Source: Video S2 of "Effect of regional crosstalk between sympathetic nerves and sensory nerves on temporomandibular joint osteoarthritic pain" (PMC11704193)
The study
The authors use a unilateral anterior crossbite model of jaw-joint osteoarthritis in mice, and cultured rat neurons, to ask whether sympathetic nerves and their transmitter norepinephrine (NE) have any influence on sensory nerves and joint pain.

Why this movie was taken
It is one of four live-cell calcium recordings of cultured trigeminal ganglion neurons (TGN, sensory neurons taken from newborn Sprague-Dawley rats): untreated, with NE, with prostaglandin E2 (PGE2), and with NE plus PGE2. This is the NE condition. It is a single field with one green channel, the calcium signal, brighter when intracellular calcium is higher. The main text does not name the calcium indicator, the NE dose, the frame interval or the total duration, and it is not stated at which frame NE is added. The frames carry no clock, label or scale bar.

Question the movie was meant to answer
Does the calcium signal of cultured trigeminal ganglion neurons change over time in the NE condition, and if so, in which cells and with what pattern?

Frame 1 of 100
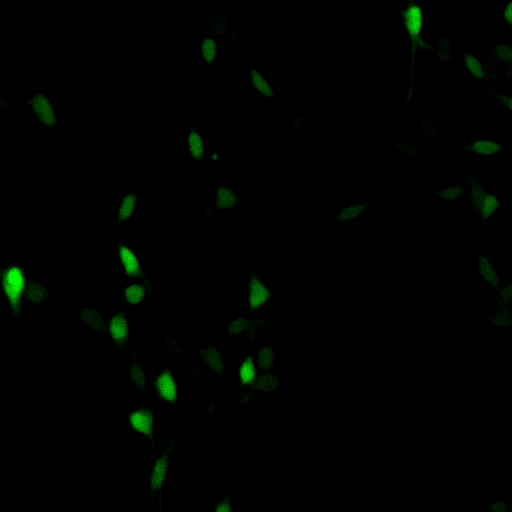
These are sensory neurons of the newborn rat trigeminal ganglion, the cells that carry touch and pain signals from the face and jaw joint, now cultured without their normal targets. Sensory neurons generally keep resting cytosolic calcium very low by pumping it out or into stores. It rises when voltage-gated or TRP channels open, or when the endoplasmic reticulum releases it. The experiment asks whether norepinephrine, the sympathetic transmitter, can shift that balance directly. In other cells, α1 receptors release stored calcium through Gq and IP3, β receptors raise cAMP and can sensitise channels, and α2 receptors usually restrain calcium entry, so a rise, a fall or no change are all plausible.

At this moment the cells differ widely in calcium signal: a few oval, triangular or teardrop-shaped bodies are strong, many are intermediate, and some close neighbours are barely above background. Several bodies taper into thin processes, one of them long, consistent with neurite regrowth. Many cells are slender spindles, and without an identity marker some could be Schwann cells or other glia. The differences may reflect resting calcium, but also indicator loading or cell thickness, so each cell must serve as its own baseline. Whether norepinephrine is already present is unknown.

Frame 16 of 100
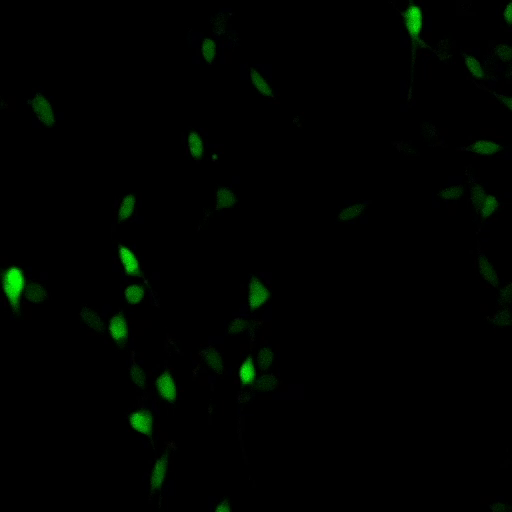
Most cells hold a steady calcium balance over this stretch: the strong cells stay strong, the faint ones stay faint, and none flashes. Influx and store leak are therefore probably matched by the pumps that clear calcium. Stable differences between neighbours fit fixed differences in resting calcium or dye loading better than ongoing activity. The recording holds only one new image every five frames, so brief spikes would be missed.

The clearest exception is the oval cell just above the lower triangular neuron, which loses about a fifth of its signal step by step. Its triangular neighbour stays level, so this is probably calcium drifting down in one cell, perhaps after activity that began before the recording. The small diamond-shaped cell drifts the other way, gaining about 14%, and a hair-thin process below the cluster becomes just detectable, while the cells touching it do not change. Such slow, private drifts show that resting calcium here is not perfectly fixed. The quiet can be read as a pre-norepinephrine baseline, or as norepinephrine present without a prompt, shared response; these frames cannot separate the two.

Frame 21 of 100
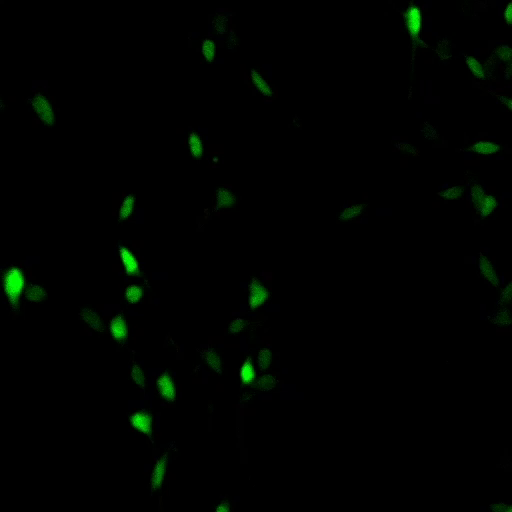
The neurons are disturbed together here but show no clear calcium response: the ranking of strong, intermediate and faint cells is unchanged, and no rise passes to a neighbour. Nearly all bodies become abruptly smaller and sharper, by about 16% in area, and many look stronger, including the elongated cell above the round one, the diamond-shaped cell and several faint cells. The thin processes dim, including the long one on the upper neuron. The hair-thin process below the lower cluster stays faintly visible.

A shared norepinephrine-driven rise could brighten the bodies, but would not readily explain processes dimming at the same time. A sudden focus shift probably explains both, since neurites lie flat and bodies stand higher; brief cell shrinkage is less likely but possible. Bodies compact at this same point in the two recordings with PGE2, but not in the untreated one. This is therefore probably the moment solution was added, making the earlier frames a baseline. That timing is a guess from the disturbance, not something marked in the movie. The oval cell does not share the brightening and stays on its slow decline.

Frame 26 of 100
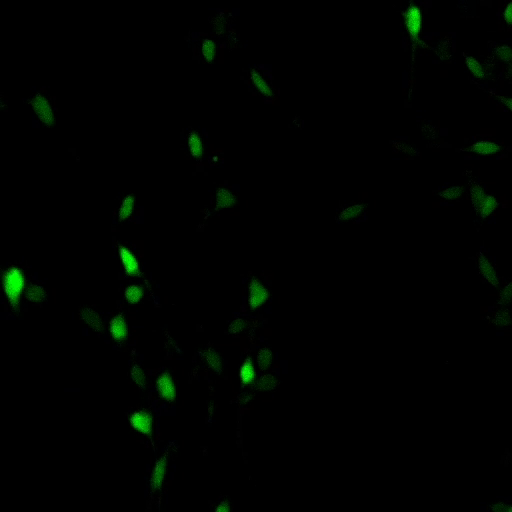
The field is recovering from the disturbance, and one cell may be starting to respond. Bodies spread part of the way back to their earlier size and most of the faint ones lose the signal they had just gained. Several thin processes return on unconnected cells: the tail of the lower triangular neuron, the start of the process running past the round cell, and a short stretch below the spindle cell between the oval and diamond-shaped cells. The upper neuron's long process stays dim, so the return is not uniform. A relaxing focus shift probably explains most of this, although calcium entry into individual processes is possible, since their small volume lets calcium rise quickly.

Against this general fading, the slender cell just below the diamond-shaped one strengthens by more than half, though it is still faint. Its two faint neighbours weaken by about a tenth over the same step, so focus alone is a poor explanation. This is probably the first sign of a calcium rise in one small cell. The lower triangular neuron also gains slightly. If the disturbance did mark norepinephrine addition, these changes follow it closely, but timing alone does not show cause.

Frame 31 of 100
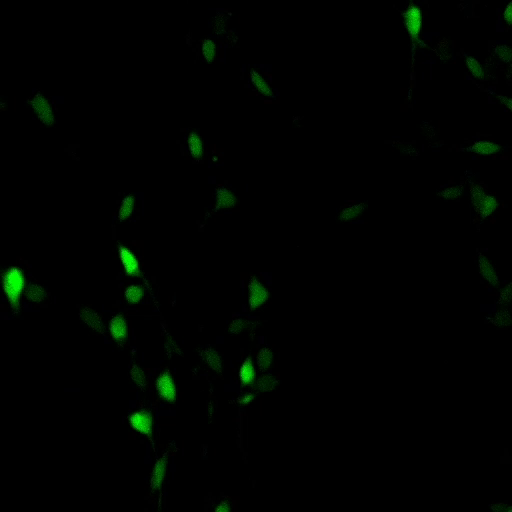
The slender cell below the diamond-shaped one now raises its calcium sharply, its signal more than tripling, while the two faint cells beside it stay nearly level and the diamond-shaped cell weakens slightly. It is not alone. The oval cell above the lower triangular neuron reverses its long decline and gains about 30%, the triangular neuron gains about 15%, and the elongated cell above the round one gains about 10% as the process trailing from it becomes plainly visible. Residual focus drift could add to the thin process, but most bodies are fading slightly in this step, so the larger gains are probably real.

These cells probably let calcium in through membrane channels or released it from the endoplasmic reticulum. Norepinephrine acting through α1 receptors could cause the latter, but spontaneous activity would look similar. The responders are mixed in size and lie among cells that do not change, with no front linking them. That fits differing excitability or receptor expression better than spread from one cell. The slender cell's small size leaves open whether it is a neuron or glia.

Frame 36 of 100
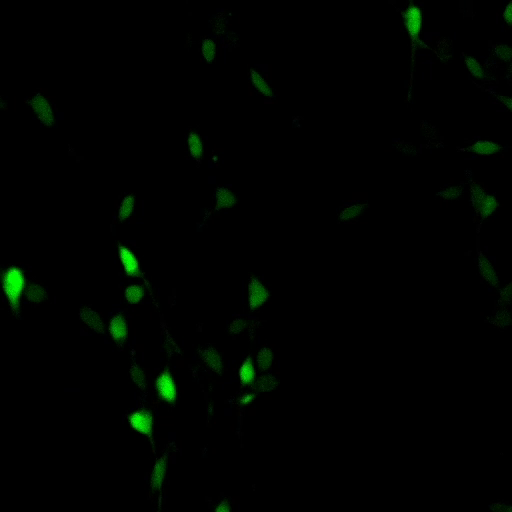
The calcium response is spreading in number, though not as a wave. The oval cell above the lower triangular neuron climbs a further 39% or so and is now one of the strongest in the field. The slender cell is still rising, by about 30%, and the triangular neuron gains again, with its tail much clearer. The spindle cell between the oval and diamond-shaped cells joins with a gain of about 30%, and the faint round cell beside the diamond-shaped one and the faint cell beside the neuron below the round cell creep up by about a tenth.

The round cell, the diamond-shaped cell and the faint spindle beside the oval cell do not follow, and the median cell is flat, so focus cannot explain the pattern. Continued entry through membrane channels, perhaps after store release, could keep calcium climbing over several samples, although repeated brief spikes could be averaged into such a slope.

Responders sit next to non-responders and start at different steps. This fits norepinephrine acting on cells with differing receptors or excitability, but staggered spontaneous activity remains possible.

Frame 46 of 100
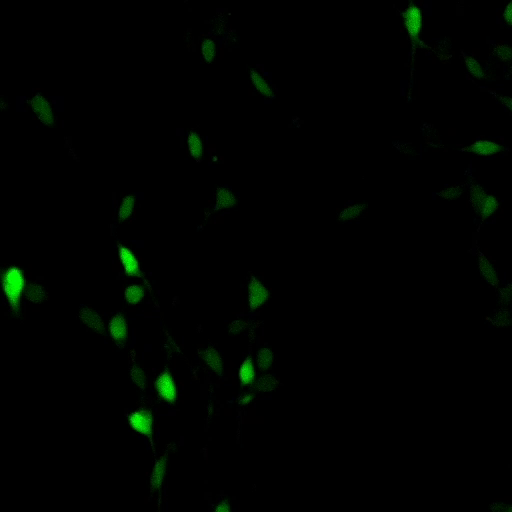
The responding cells now separate into different phases. The slender cell below the diamond-shaped one has passed its peak and loses about 40% of its signal, while its faint neighbours and the diamond-shaped cell change little. Clearance therefore probably outpaces entry or release. In trigeminal neurons, membrane calcium ATPase is considered the main remover, with sodium-calcium exchange contributing (PMC3646678). The oval cell crests midway and ends slightly lower, and the lower triangular neuron reaches its peak, about one and a half times its starting level, also midway.

Other cells are still going up. The spindle cell between the oval and diamond-shaped cells gains a little more. A spindle-shaped cell well away from the cluster, in the group below the upper neuron, starts a new rise of about 35%, and the thin process pointing from it becomes visible. Its close neighbours do not follow.

A late start in a distant cell argues against a single shared trigger acting with one delay, and no front joins it to the earlier responders. Differing receptor sets or excitability could spread the onsets, and so could spontaneous activity.

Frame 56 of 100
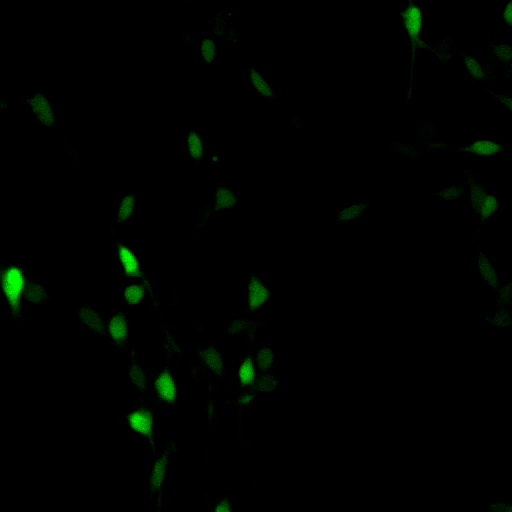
The first responders are bringing their calcium down. The oval cell above the lower triangular neuron loses about a fifth of its signal and no longer stands with the strongest, and the triangular neuron falls by about a tenth. The slender cell below the diamond-shaped one drops more slowly than before and is still about three times its starting level, so residual entry or store leak is probably nearly balancing the pumps. A fast fall followed by a slow one is common when a large calcium load is cleared.

The later responders behave differently. The distant spindle-shaped cell below the upper neuron stays high, and the spindle cell between the oval and diamond-shaped cells holds most of its gain. The teardrop cell and the elongated cell stay level and the round cell gains slightly, so bleaching or focus drift cannot account for the larger falls.

No cell starts a large new rise. If norepinephrine is present, its effect is ending in some cells while still held in others. Receptor desensitisation could end a response, but so could the ordinary close of spontaneous activity.

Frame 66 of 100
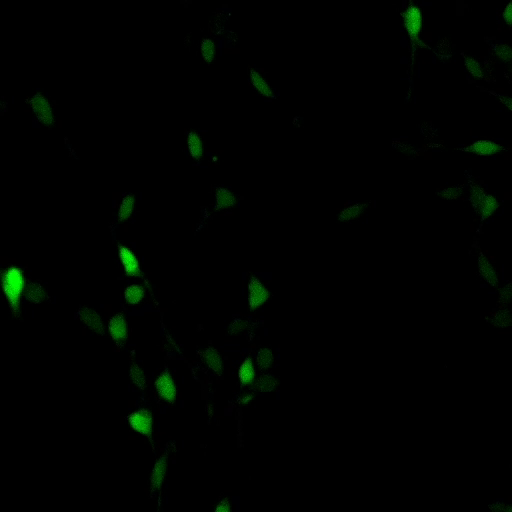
The oval cell above the lower triangular neuron keeps clearing calcium at an undiminished pace, losing nearly another quarter of its signal and dropping below where it began the recording. The triangular neuron follows at about 15%. The slender cell below the diamond-shaped one barely falls and remains about three times its starting level, so its recovery has a plateau, with residual entry or leak probably balancing the pumps.

The faint round cell beside the diamond-shaped one begins to weaken, losing about a fifth, and the spindle cell between the oval and diamond-shaped cells declines by about a tenth. The distant spindle-shaped cell below the upper neuron is just past a broad peak and still close to it. The diamond-shaped cell loses about a tenth and thin processes are level or slightly fainter, so mild bleaching may contribute throughout, but it cannot produce falls this different in neighbouring cells.

No further cell starts a clear rise and the strong teardrop cell nearly holds. Each responder recovers on its own schedule, which points to cell-specific calcium handling rather than a common end to the stimulus.

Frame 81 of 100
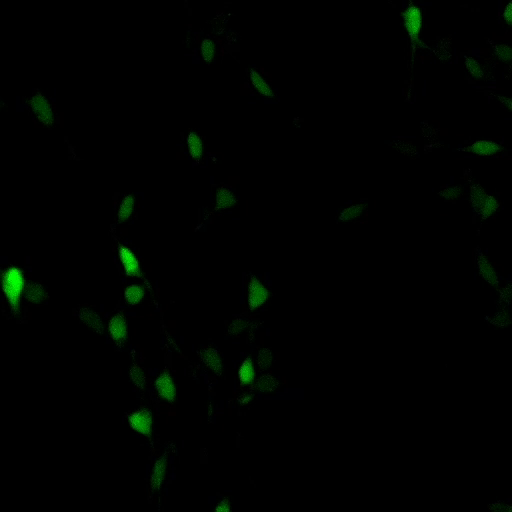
The faint round cell beside the diamond-shaped one makes the clearest move of this stretch: its signal falls by about 45%, to roughly half its starting level. The diamond-shaped cell and the other faint cell beside it hold nearly steady, so bleaching or focus is a poor explanation. Its calcium may be dropping below the earlier resting level, or the cell may be losing dye through a leaking membrane; the movie cannot separate these.

The earlier responders keep drifting down. The oval cell above the lower triangular neuron loses another fifth and the triangular neuron about 15%. The slender cell wavers, dipping, partly recovering and dipping again, and ends lower but still above its start. The distant spindle-shaped cell below the upper neuron, the last to rise, is now clearly declining too, by almost a fifth. Pumps and exchangers slightly outpacing entry would produce such slow slopes. Some bleaching probably adds to them, since the hair-thin process below the cluster also nearly vanishes.

The teardrop cell holds nearly steady and no new rise appears. Any norepinephrine present is evoking no visible delayed or repeated response here, though briefer spikes could be missed.

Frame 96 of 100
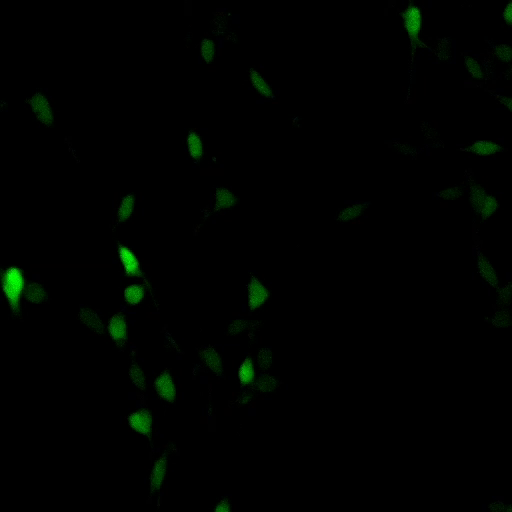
The slender cell below the diamond-shaped one has now cleared most of its calcium rise. Its body falls stepwise to about as faint as its two neighbours, which stay nearly level, ending about one and a half times its starting signal. Because those neighbours do not fade with it, pumps and exchangers returning calcium to rest remain the best explanation. The long rise and slow recovery look more like prolonged entry or store release than a single action-potential spike.

The oval cell weakens by about a tenth, to roughly 60% of its early level, and the triangular neuron by almost a fifth, to about three quarters. The distant spindle-shaped cell below the upper neuron is back at its starting level. Falls below the start could mean lowered resting calcium, but bleaching probably contributes, since most cells fade over time in the untreated recording too. In contrast, the round cell gains about a fifth, a late, small rise that the frames end too soon to follow.

With the recording almost over, several separate cells have shown slow, staggered transients, while most have not. Any norepinephrine effect here is therefore partial and cell-specific. The untreated recording also contains a few slow rises, so this movie alone cannot separate it from spontaneous activity.

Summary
Sensory neurons generally keep cytosolic calcium low with pumps, exchangers and stores, so a rise reports membrane entry or store release outpacing clearance. Through frame 16 most cells held a stable signal, apart from a slow fall in the oval cell and small drifts elsewhere. At frame 21 nearly all bodies abruptly looked smaller and sharper, then relaxed. This also happens in the two recordings with PGE2 but not in the untreated one, so it probably marks solution addition.

After it, about seven of 37 bodies rose more than 30% above baseline. The slender cell below the diamond-shaped one rose nearly sevenfold by frame 36 and was almost back by 96. The oval cell and the lower triangular neuron rose about 50% by frame 41 and then fell below their starting levels. Two faint cells and the spindle cell between the oval and diamond-shaped cells rose 35 to 55%, and a distant spindle-shaped cell rose last, peaking near frame 61. The faint round cell, one of these, then fell to half its starting level. No travelling wave appeared.

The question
Yes, in a minority of cells. Calcium signal rises slowly in about seven cells, most starting between frames 26 and 36, with peaks from about 36 to 61 and slow recoveries; most others hold or fade.

The movie cannot show that norepinephrine caused this. In the untreated recording three of 20 bodies also rise more than 30%, one of them a slow transient away from the field edge, so the fraction is similar. The clustering after the probable addition is suggestive only. With PGE2, by contrast, almost every cell rises, the median about fourfold and gradually; with norepinephrine plus PGE2, almost every cell rises by frame 26, the median about ninefold. One field per condition, an unmarked addition time, unmarked cell identity and only one new image per five frames limit all of this.

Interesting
1. Norepinephrine alone does little here, yet the combined recording is faster and larger than PGE2 alone. Norepinephrine may prime channels or stores that PGE2 then engages, for example through β2 receptors, which cultured rat trigeminal neurons express (PMC10525138). α2 receptors can instead inhibit TRPV1 in dorsal root ganglion neurons (PMC5755923). The difference is clear between these movies, the mechanism a guess. Replicate fields with α1, α2 and β blockers would test it.

2. The slender cell rises within about three new images and recovers over about 60 frames. This could mean store release followed by prolonged entry, or slow clearance. I am fairly sure of the time course, unsure of the mechanism. Calcium-free medium and SERCA block would separate these. It is small and might be glia; staining for βIII-tubulin and S100 afterwards would tell.

3. The oval cell falls for 25 frames, rises well above its start, then falls below it. This could be slow spontaneous activity that predates any addition, or a response laid over a falling baseline. Its neighbours do not share the pattern, so focus is unlikely. A long untreated baseline with a calcium-insensitive reference dye would decide.

